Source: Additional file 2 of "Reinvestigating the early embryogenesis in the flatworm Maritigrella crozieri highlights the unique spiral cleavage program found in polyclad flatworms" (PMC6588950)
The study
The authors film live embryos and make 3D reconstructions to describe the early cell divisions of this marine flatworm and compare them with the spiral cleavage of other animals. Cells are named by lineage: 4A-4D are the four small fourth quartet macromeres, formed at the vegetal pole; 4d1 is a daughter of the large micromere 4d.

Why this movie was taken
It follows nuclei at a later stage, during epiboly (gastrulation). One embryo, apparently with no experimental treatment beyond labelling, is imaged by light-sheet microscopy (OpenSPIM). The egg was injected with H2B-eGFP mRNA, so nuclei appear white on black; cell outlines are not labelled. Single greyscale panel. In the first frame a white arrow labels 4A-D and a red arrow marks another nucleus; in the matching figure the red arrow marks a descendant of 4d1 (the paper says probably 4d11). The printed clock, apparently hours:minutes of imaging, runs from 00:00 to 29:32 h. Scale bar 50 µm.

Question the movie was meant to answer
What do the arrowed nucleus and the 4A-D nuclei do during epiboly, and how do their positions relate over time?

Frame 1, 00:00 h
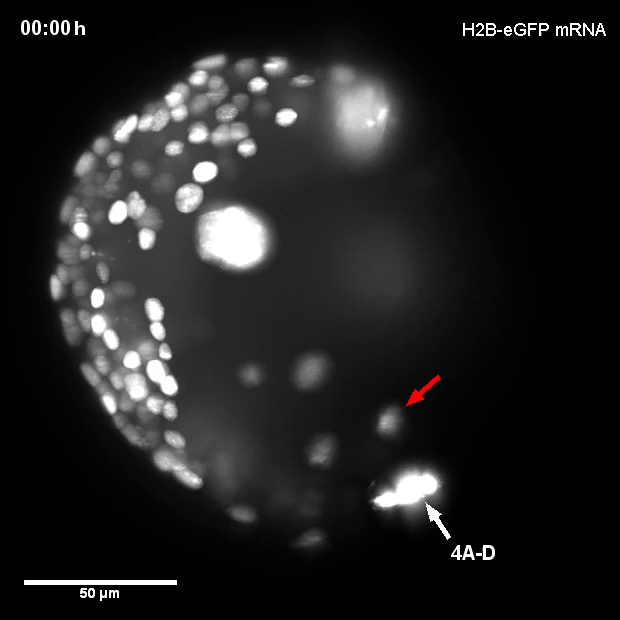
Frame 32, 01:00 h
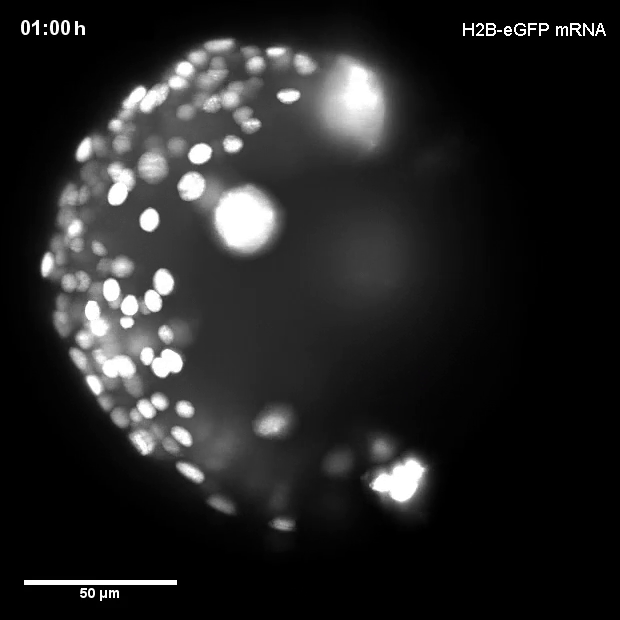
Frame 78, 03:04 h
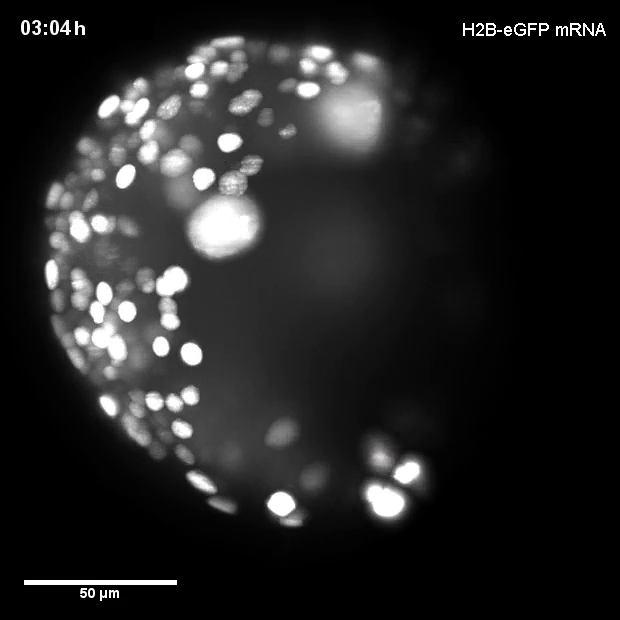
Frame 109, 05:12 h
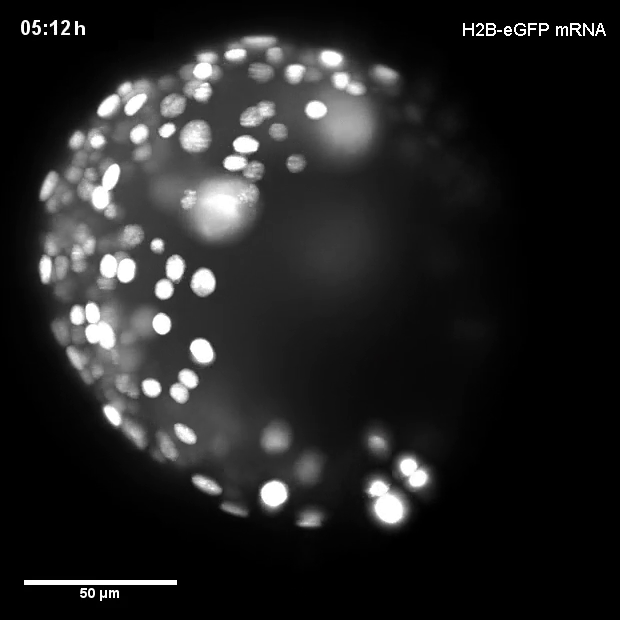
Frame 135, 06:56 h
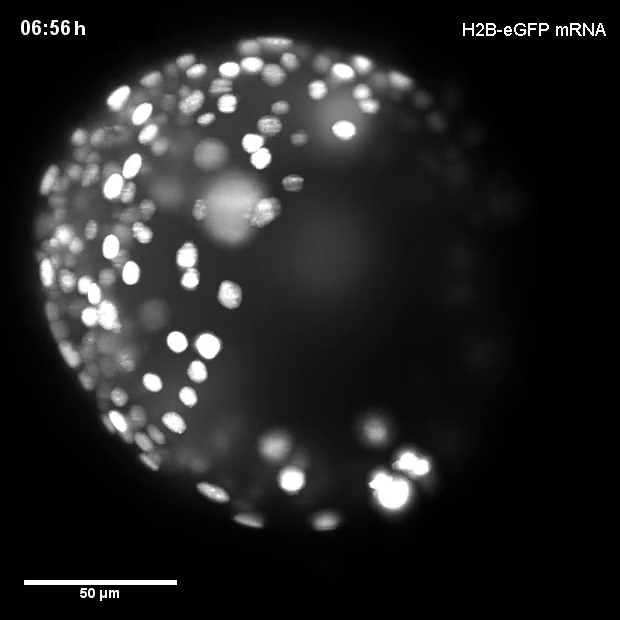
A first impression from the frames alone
The 4d1 descendant moves in bursts separated by long pauses. Most of its displacement comes in short episodes: an approach to 4A-4D in the first 20 minutes, a jump of about 10 µm just after 10:24 (mostly by 10:40), and a rapid move toward the rim around 19:12-19:28. Between these it holds nearly still for hours while the surface sheet keeps moving. This differs from steady passive transport and would fit intermittent migration, release from neighbour contacts, or being pushed when nearby cells rearrange. The nucleus is dim around the second jump, so a depth change or mistaken identity could mimic a burst. The arrow at 14:04 supports identity after that jump but not after 19:12.

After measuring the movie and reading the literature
One flatworm nucleus jumps twice while drifting
In one flatworm embryo, one tracked nucleus creeps slowly for about 20 hours and is twice displaced by roughly 10 micrometres within minutes, but most of its travel, and most of its retreat from the vegetal macromeres, is slow.

What could not be tested comes first. There are no image stacks, no cell outlines and no second embryo, so depth, cause and recurrence are open, and my comparison nuclei were linked with a 5 µm cap per step, so I cannot say that jumps are rare. All claims concern one nucleus in one embryo.

During epiboly a sheet of small cells spreads over large yolky cells, with four tiny macromeres, 4A-4D, at the vegetal end. The movie follows a nucleus that the authors assign to a 4d1 descendant. The first reader said that it moves in bursts between long pauses.

Two of the three named episodes are clearly above tracking noise. From 10:24 to 10:40 the nucleus moves down-left, then up-left, about 10 µm net. One frame catches it midway; the old place empties and the new one fills. 4A-4D do not shift, nor does the median nucleus, and no sister is seen. The authors' Fig. 4h arrows this midway position. Around 19:04-19:44 the nucleus wobbles, then drops about 10 µm toward the rim, where it overlaps surface nuclei; this one is less secure. Both exceed twice the 99% limit for a smooth path plus jitter; the opening move exceeds it only slightly.

The larger claim fails. Slow segments add up to 43 µm, all fast ones to 32 µm, and the 'pauses' drift at 1.4-4.5 µm/h. The approach takes until 1:20-2:00. The retreat from 8 to 30 µm takes about eleven hours, and the 10:24 jump supplies only about 4 µm of it. The share of path in the fastest tenth of windows is 0.30, against 0.18-0.28 in nine comparison tracks, and typical movement is ordinary. Another deep nucleus shifted about 9 µm early on, before dividing. A small shift near 13:20 comes with sudden brightening and probably reflects depth.

Mechanism is inference. A bent, reversing path suits squeezing among yolky neighbours, or a move of the nucleus inside its cell, at least as well as directed migration. Membrane label and the original stacks would decide.

The paper describes approach and departure but gives no speeds. Stop-and-go movement is known in zebrafish and mouse gastrulae, and vegetal then inward movement of 4d-derived cells in an annelid. What is left as new is the kinetics of a single nucleus: modest and unreplicated.

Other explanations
(a) Active intermittent migration. For: two events above the null; the paper says 'migrating cell'. Against: two events in 20 h, bent path, steady drift between, and only about 4 of 22 µm of the retreat comes from the 10:24 jump. No protrusions can be seen. About 20%.
(b) Identity swap. At 10:24, about 7%: nothing at the landing place before (16 grey levels) or the departure place after (13), and frame 189 links them. For it: the nucleus is dim. After 19:44, about 40%.
(c) Anaphase at 10:24. For: frame 189 is bar-like. Against: no second daughter, signal not halved, though signal flickers about two-fold from frame to frame, which weakens this test. About 5%.
(d) Drift, rotation or refocus. Against at 10:24: 4A-4D static, common step 0. About 5%, but a component in depth cannot be excluded. The 13:20 event, with its brightness step, is best read as a depth change.
(e) Slow continuous path plus tracking jitter (the reader's refuting case). Accepted for most of the record and not far from the data at the start (6.0 against 4.7 µm); rejected for 10:24 and 19:20.

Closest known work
Nearest: PMC6588950 (source, opened): same nucleus, same movie, approach and departure. Left as new: only the kinetics of this one nucleus, namely slow drift and two fast displacements.
PMC5010735 (zebrafish mesendoderm, opened by keyword): run and tumble phases, about 5 and 3 min, speed ratio about 1.8. Stop-and-go movement is known; here there are two events hours apart.
PMC6450669 (mouse mesoderm, opened by keyword): irregular migration, cells stop and tumble.
PMC5764573 (Platynereis 4d, opened): 4d-derived putative germ cells cluster, move vegetally through epiboly, then go inside; no bursts in the passages read.
PMC2876153 (M. crozieri, fixed stages, opened by keyword): epiboly, undivided 4A-4D; no live tracks in the passages read.
PMC4929743 (OpenSPIM, same species, opened by keyword): methods; nothing on these cells in the passages read.
PMC8260996: search result only.

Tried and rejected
First greedy tracker was captured by 4A-4D; replaced by hand-anchored tracking. One anchor (frame 231) was mis-seeded and makes a spurious 5.3 µm step at 232-233. Wide-gate linking of all nuclei gave swaps and overlay text; those faster controls are not used, though they also show larger displacements (up to about 20 µm) that I could not all prove to be swaps. The automatic jump search flagged 69 frames in 93 nucleus-hours, many of them overlaps and not individually checked; at least one other deep nucleus shifted about 9 µm around 0:28-0:44 before dividing near 1:08, so fast displacement is not unique to the arrowed nucleus. Claims of rarity were dropped. Fate after 19:44 was not followed.

